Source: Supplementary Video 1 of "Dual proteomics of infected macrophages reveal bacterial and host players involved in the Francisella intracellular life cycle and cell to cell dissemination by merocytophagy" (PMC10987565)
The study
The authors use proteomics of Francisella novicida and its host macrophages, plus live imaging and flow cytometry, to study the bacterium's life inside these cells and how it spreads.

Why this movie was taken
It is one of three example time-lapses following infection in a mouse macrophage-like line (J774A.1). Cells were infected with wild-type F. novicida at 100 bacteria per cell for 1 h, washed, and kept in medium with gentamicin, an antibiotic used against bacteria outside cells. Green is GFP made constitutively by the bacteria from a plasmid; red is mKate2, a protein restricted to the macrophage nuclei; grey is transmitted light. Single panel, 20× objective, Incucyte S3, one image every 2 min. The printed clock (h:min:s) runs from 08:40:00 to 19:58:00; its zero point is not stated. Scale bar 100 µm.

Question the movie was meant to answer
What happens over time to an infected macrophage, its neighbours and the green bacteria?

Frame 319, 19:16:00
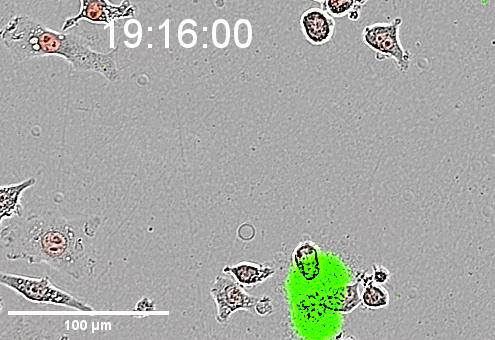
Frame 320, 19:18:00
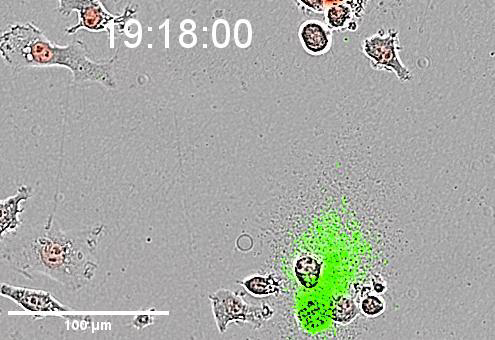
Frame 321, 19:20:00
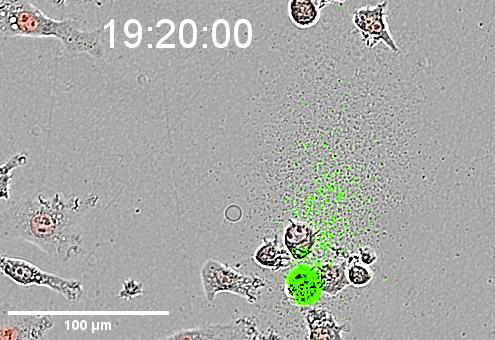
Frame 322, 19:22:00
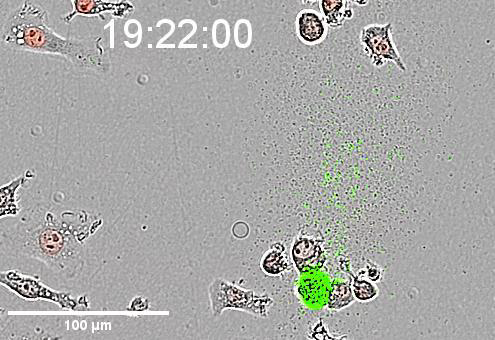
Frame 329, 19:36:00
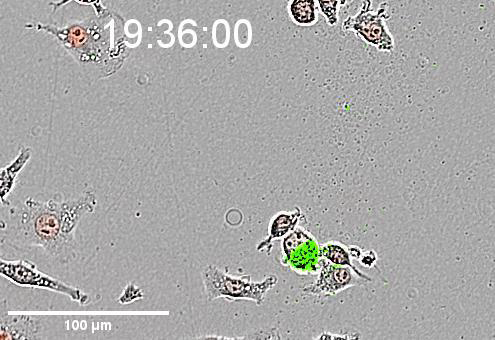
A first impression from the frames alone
Hours of gripping without engulfment, then apparent engulfment within about 12 minutes of rupture. Frames show: the third neighbour touches the rounded host from 13:18 (with a gap after about 18:06) and never visibly encloses it. After rupture at 19:14-19:16 the corpse closes on this cell's stationary nucleus, and by 19:28 the two seem to share one outline. Known: exposed phosphatidylserine and loss of 'don't-eat-me' signals license corpse uptake. Inference: rupture, rather than rounding or bacterial load, may be the switch that makes this host edible. Softening or shrinkage of a target too large to swallow would give the same timing. If general, each lysis would pass a concentrated dose on almost at once. This is one event, and no cup closure is seen.

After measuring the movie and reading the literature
Burst infected macrophage is torn up and shared
A macrophage packed with Francisella stays whole for hours among other macrophages, but within minutes of bursting its remains are drawn against a neighbour and appear to be shared out; two hosts in a second movie look similar, though only one of the three hosts shows both a clear burst and clear uptake.

Untested first: no membrane label, z-stack, death dye or blocking experiment exists here, so closure, the exact moment of rupture and the signal cannot be checked. Of three hosts, one shows both a clear burst and clear bulk uptake.

A J774 macrophage filled with green Francisella sits rounded for hours among other macrophages. At 19:14 it is whole; at 19:16 it has burst, and green area rises almost threefold. After removing stage drift, the third neighbour's nucleus hardly moves while the corpse travels to it: centre-to-centre distance is 30.5 µm at 19:20, 15.9 at 19:24 and 10.7 at 19:30. The cells had drawn apart just before; in earlier contact they lay about 18-28 µm apart in sampled frames, with no enclosure seen. The first reader missed two things. This neighbour already carried a small green patch before the burst, and the corpse was not one cell's meal: from about 19:38 a second neighbour carries granular green as well.

The second movie gives partial repeats. One host, whole for hours, shows faint spray at about 17:00, is drawn into lobes, and by 17:34 three nucleated cells each hold a separate green mass and then walk apart. But its green area did not jump, no specks were counted, and a neighbour overlapped it beforehand, so rupture first is not proven. Another host bursts visibly about 17:40, but most of its green is lost and only remnants lie near neighbours. The third movie is the same field and clock as the first.

Best explanation: neighbours phagocytose and tear up the lytic corpse. Rupture is not a switch for all transfer, since small amounts passed earlier from intact hosts; it may mark a change to bulk uptake. Eat-me signal and mechanical collapse cannot be told apart. Long gripping is not required.

The paper calls the first movie pyroptosis with release outside, shows what appears to be this burst in Figure 4A, and calls the second clustering with cell-to-cell transfer, arguing that donors survive. In what I read it does not mention uptake of a corpse.

The ingredients are known. Pyroptotic cells are readily engulfed and two cells can rip one necrotic cell apart (nearest); dead mycobacteria-filled macrophages kill their eaters; Francisella-filled neutrophils infect macrophages that eat them. Blocking cell death did not reduce Francisella spread elsewhere. What is left is a bacteria-filled host followed in the same contacts before and after its burst: a new case of a known kind, in author-selected movies that give no frequency.

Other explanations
1. Mechanics, not signals: an intact, swollen host is too big or taut to bite, and a collapsed corpse can be cut up. Fits tearing. PMC12716991 (opened) finds low target tension favours biting and high tension whole engulfment, for antibody-coated targets. Cannot be separated from an eat-me signal here; about 50% as the main gate.
2. Passive collapse or adhesion: the corpse sticks to neighbours and retracts on to them. Possible for the first minutes of S1; in S2 the cells walk apart with their shares. About 15%.
3. Transfer or tearing of a host not yet burst (merocytophagy, the authors' reading of S2). True of earlier small transfers: a small neighbour holds green by about frames 350-376 while the host stays whole. For the first S2 host it cannot be excluded, since its burst is faint and a neighbour overlaps it first. It does not fit S1. About 15% overall.
4. Display or focus artefact: clipped glow exaggerates shrinkage, but motion and division into separate cells are not glow. Under 5%.
5. Chance timing: two clear bursts, each followed within minutes by change, argue against it, but n is tiny and the authors chose the movies.

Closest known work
Nearest: PMC6796833 (opened). Pyroptotic and necroptotic cells are engulfed more efficiently than apoptotic ones, including by bone-marrow macrophages, and a movie shows two live cells ripping one necroptotic cell apart. Same: lytic corpse, competing eaters, tearing. Left as new: a bacteria-filled host, followed in the same contacts before and after its burst.
PMC5319838 (opened): dead Mycobacterium tuberculosis-filled macrophages are internalised by others, which then die. Same: infected corpse as a concentrated dose. Differs: organism, time scale, no sharing in the passages read.
PMC12443744 (opened): Francisella tularensis-infected neutrophils are engulfed by human macrophages and the bacteria grow there. Differs: viable neutrophil donors, no rupture.
PMC4786427 (opened): Francisella transfer by contact; inhibiting apoptosis or necrosis did not change the number of infected cells, which argues against lysis as the main route in that system.
PMC12043706 (opened): merocytophagy; my search words for dead, dying or pyroptotic donors had no match.
PMC12716991 (opened): target tension chooses biting or engulfment.
PMC11695261 (abstract in search only): pyroptotic corpses carry filopodia recognised by dendritic cells.

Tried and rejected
Frame 319-320 centroids (spray bias). Automatic area of the pre-burst green patch (host glow leaks in). Automatic speck count as a burst detector in S2: it found 0 near the first host and 1-2 near the second, so it neither confirms the faint burst nor picks up well the scatter visible by eye. Automatic host area over S2 (65-532 µm²): segmentation unstable, so 'hours intact' there is by eye. S3 as an independent repeat (same field). S3's left edge as follow-up of the eaters: the main eater lies outside the frame; dark bleb-like bodies appear beside the right-hand eater and one neighbour survives with no sustained outgrowth seen; too partial to judge fate. Shrinkage as evidence of digestion. The literal 'hours of gripping' requirement: one S2 eater, newly born by division, had been near the host for only about 25 min before its burst (frames 484-497).

